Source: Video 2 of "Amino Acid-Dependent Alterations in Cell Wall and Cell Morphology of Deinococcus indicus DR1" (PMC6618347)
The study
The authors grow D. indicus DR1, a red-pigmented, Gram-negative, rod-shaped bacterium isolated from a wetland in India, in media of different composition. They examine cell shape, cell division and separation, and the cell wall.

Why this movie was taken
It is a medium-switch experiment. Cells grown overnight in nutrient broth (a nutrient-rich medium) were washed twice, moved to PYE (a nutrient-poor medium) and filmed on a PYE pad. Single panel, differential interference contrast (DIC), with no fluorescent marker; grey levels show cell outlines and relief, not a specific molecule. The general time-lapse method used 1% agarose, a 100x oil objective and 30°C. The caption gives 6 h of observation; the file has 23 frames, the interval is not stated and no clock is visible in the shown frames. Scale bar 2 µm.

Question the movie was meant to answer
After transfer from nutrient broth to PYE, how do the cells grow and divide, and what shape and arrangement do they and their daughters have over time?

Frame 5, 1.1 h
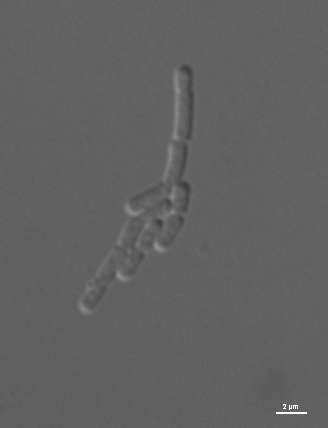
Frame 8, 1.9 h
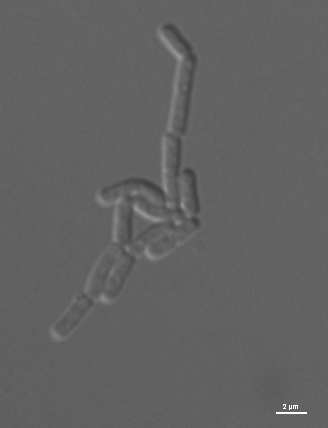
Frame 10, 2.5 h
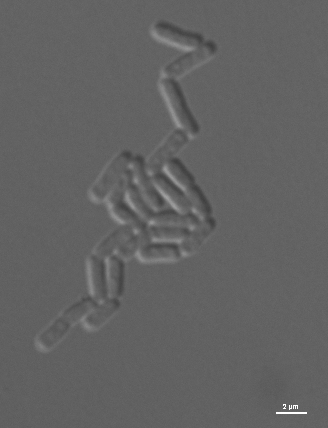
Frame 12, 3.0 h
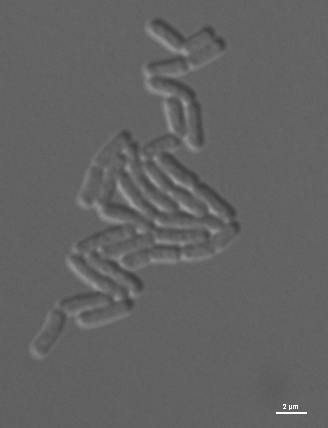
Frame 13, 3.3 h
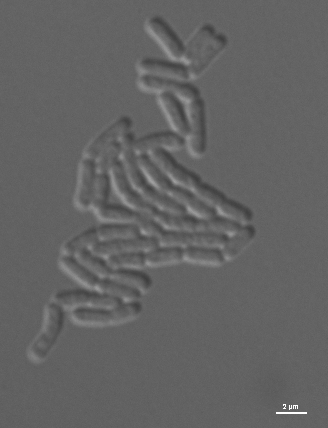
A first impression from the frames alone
Abrupt one-sided fold at a new junction with no neighbour beyond it. Frames: the new pair is nearly straight at 1.4 h and only slightly tilted at 1.6 h, sharply bent at 1.9 h and folded to an acute corner by 2.2 h, with the base still touching. No cell lies beyond the tip to push it. Established knowledge: in some actinobacteria, one-sided fracture of an outer wall layer makes daughters snap into a V. Inference: an outer envelope layer that tears asymmetrically could give the same result here, but steady buckling from growth against the pad, or pole adhesion, also fits. At about 16 min per frame, a fast snap cannot be told from a slow swing.

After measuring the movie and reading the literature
Daughter cell folds as growing bacteria push
At the free tip of a growing chain of Deinococcus, a short daughter cell folds back against its sister over several frames while staying attached, by about the amount that growth against the gel at a freely bending joint would give, so no sudden "snap" is needed, although friction and fast motion were not tested.

When a rod divides on a gel, the sisters keep lengthening. If they stay attached, the added length must push cells across the surface or fold the pair. The first reader saw a terminal daughter fold sharply with no cell beyond it, and suggested a one-sided envelope tear like the snapping of actinobacteria.

What could not be tested comes first. There is no envelope label, no low-friction or liquid control, and frames are about 16 min apart, so the cause is inferred and a brief snap cannot be excluded.

The fold is real. Drift is below one pixel, and the junction bends 12, 14, 21, 48, 107 and 137 degrees over frames 5-10. It is spread over at least three intervals, not one jump. The sisters keep contact at the inner corner. All 5 junctions I measured in the two movies fold: 3 in the main movie and 2 in nutrient broth. Folding is therefore not special to PYE or to the newest junction. As the arm's contour grows from 98 to 164 pixels, its ends separate only from 97 to 108.

Is pushing enough without a neighbour? I modelled rods with free joints, measured growth and plain drag, fitting nothing. The observed bend falls within reading error in 8 of 11 junction-intervals under each of two drag laws. In the 9 intervals with large folds, a welded joint fits none and a no-growth model fits one, at its edge. So a loose joint plus growth is sufficient for most folds. It does not prove that nothing else acts.

Some measurements went against this. Three of 11 intervals miss under each law, by up to 17 degrees, in both directions. Edge-orientation angles at frames 9 and 10 slightly exceed the model, though node-read angles at the tip do not with isotropic drag. In frames 5-7 a welded joint fits and is closer than the free one, so the joint may loosen later. One broth junction stayed still for an interval, then moved 60 degrees.

The source paper's Figure 5, from this experiment, shows V-shaped and stacked cells, but its text speaks only of rod shape and separation. The nearest known work shows E. coli and P. aeruginosa sisters buckling because they elongate toward each other from sticky old poles (PMC5856753); E. coli sister alignment also depends on the substratum (PMC2818839). True snapping takes about 10 ms with a proven hinge (PMC4999543).

Verdict: observation confirmed; envelope tear unsupported but not excluded; best read as a new case of known growth-driven folding. Fast imaging of isolated pairs with an envelope label would decide.

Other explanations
(1) Mechanical V-snap from one-sided tearing: about 7% as main driver. For: one-sided contact, sharp V, a few degrees of possible excess in one angle measure, and the still-then-60-deg step in S1. Against: tip bend develops over at least 3 intervals and growth alone suffices; node-read angles show no consistent excess. A brief snap inside an interval is untested. (2) Polar adhesion added to compression: about 40%, compatible with the main cause. For: outer pole moves only 9 and 3 px in 8->10. Against: plain drag gives nearly the same pole position at frame 9, and strong pole drag overpredicts frame 8 (-68 to -75). Not required. (3) Sister attraction or zipping after folding begins: about 15% contribution; could help the final parallel pairing; untested. (4) Drift, crossing cells or imaging artefact: <2%.

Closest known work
Nearest: PMC5856753 (Duvernoy 2018; opened by passages): E. coli and P. aeruginosa sisters adhere more at old poles, elongate toward each other, buckle and rapidly reposition. Same: sister folding driven by elongation against the substrate. Differs: isolated pairs, ablation and force data; here a chain and no adhesion data. PMC2818839 (Su 2010; opened by passages): E. coli sisters align side by side on agar, not in liquid and rarely on hyaluronic acid gel; differs: species and sliding. PMC4999543 (Zhou 2016; opened by passages): 10 ms V-snapping with hinges in actinobacteria; not seen in the Proteobacteria tested; differs: speed and proven hinge. PMC6707255 (opened by passages): closing-door septum in D. radiodurans, no snapping passage found. PMC10964502 (opened by passages): D. indicus amidases, no folding passage found. Left as new: only the measured fold angles and the free-joint test in D. indicus chains (5 junctions).

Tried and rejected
Drift as cause: rejected. 'No neighbour, so no push': rejected by the free-joint model. Welded joint (0 of 9 large folds) and no growth (1 of 9): rejected for the large folds, not for frames 5-7. Strong polar anchoring at frame 8: overpredicts. Free hinge run forward from frame 5: too wide to decide. Timing a snap: impossible at this frame rate, and the contour growth (98->164 px in 3 intervals, about 49 min on the 6 h clock) is faster than the published 120 min generation time, so the interval itself is uncertain. An 8-10 deg model shortfall in my first draft partly came from comparing two angle measures; like-for-like it disappears at the tip. First run of the wider test gave no output. S2 low-tip frame 12 orientation discarded (sd 39). Searches for Deinococcus or Gram-negative snapping and chain kinking gave no closer case.

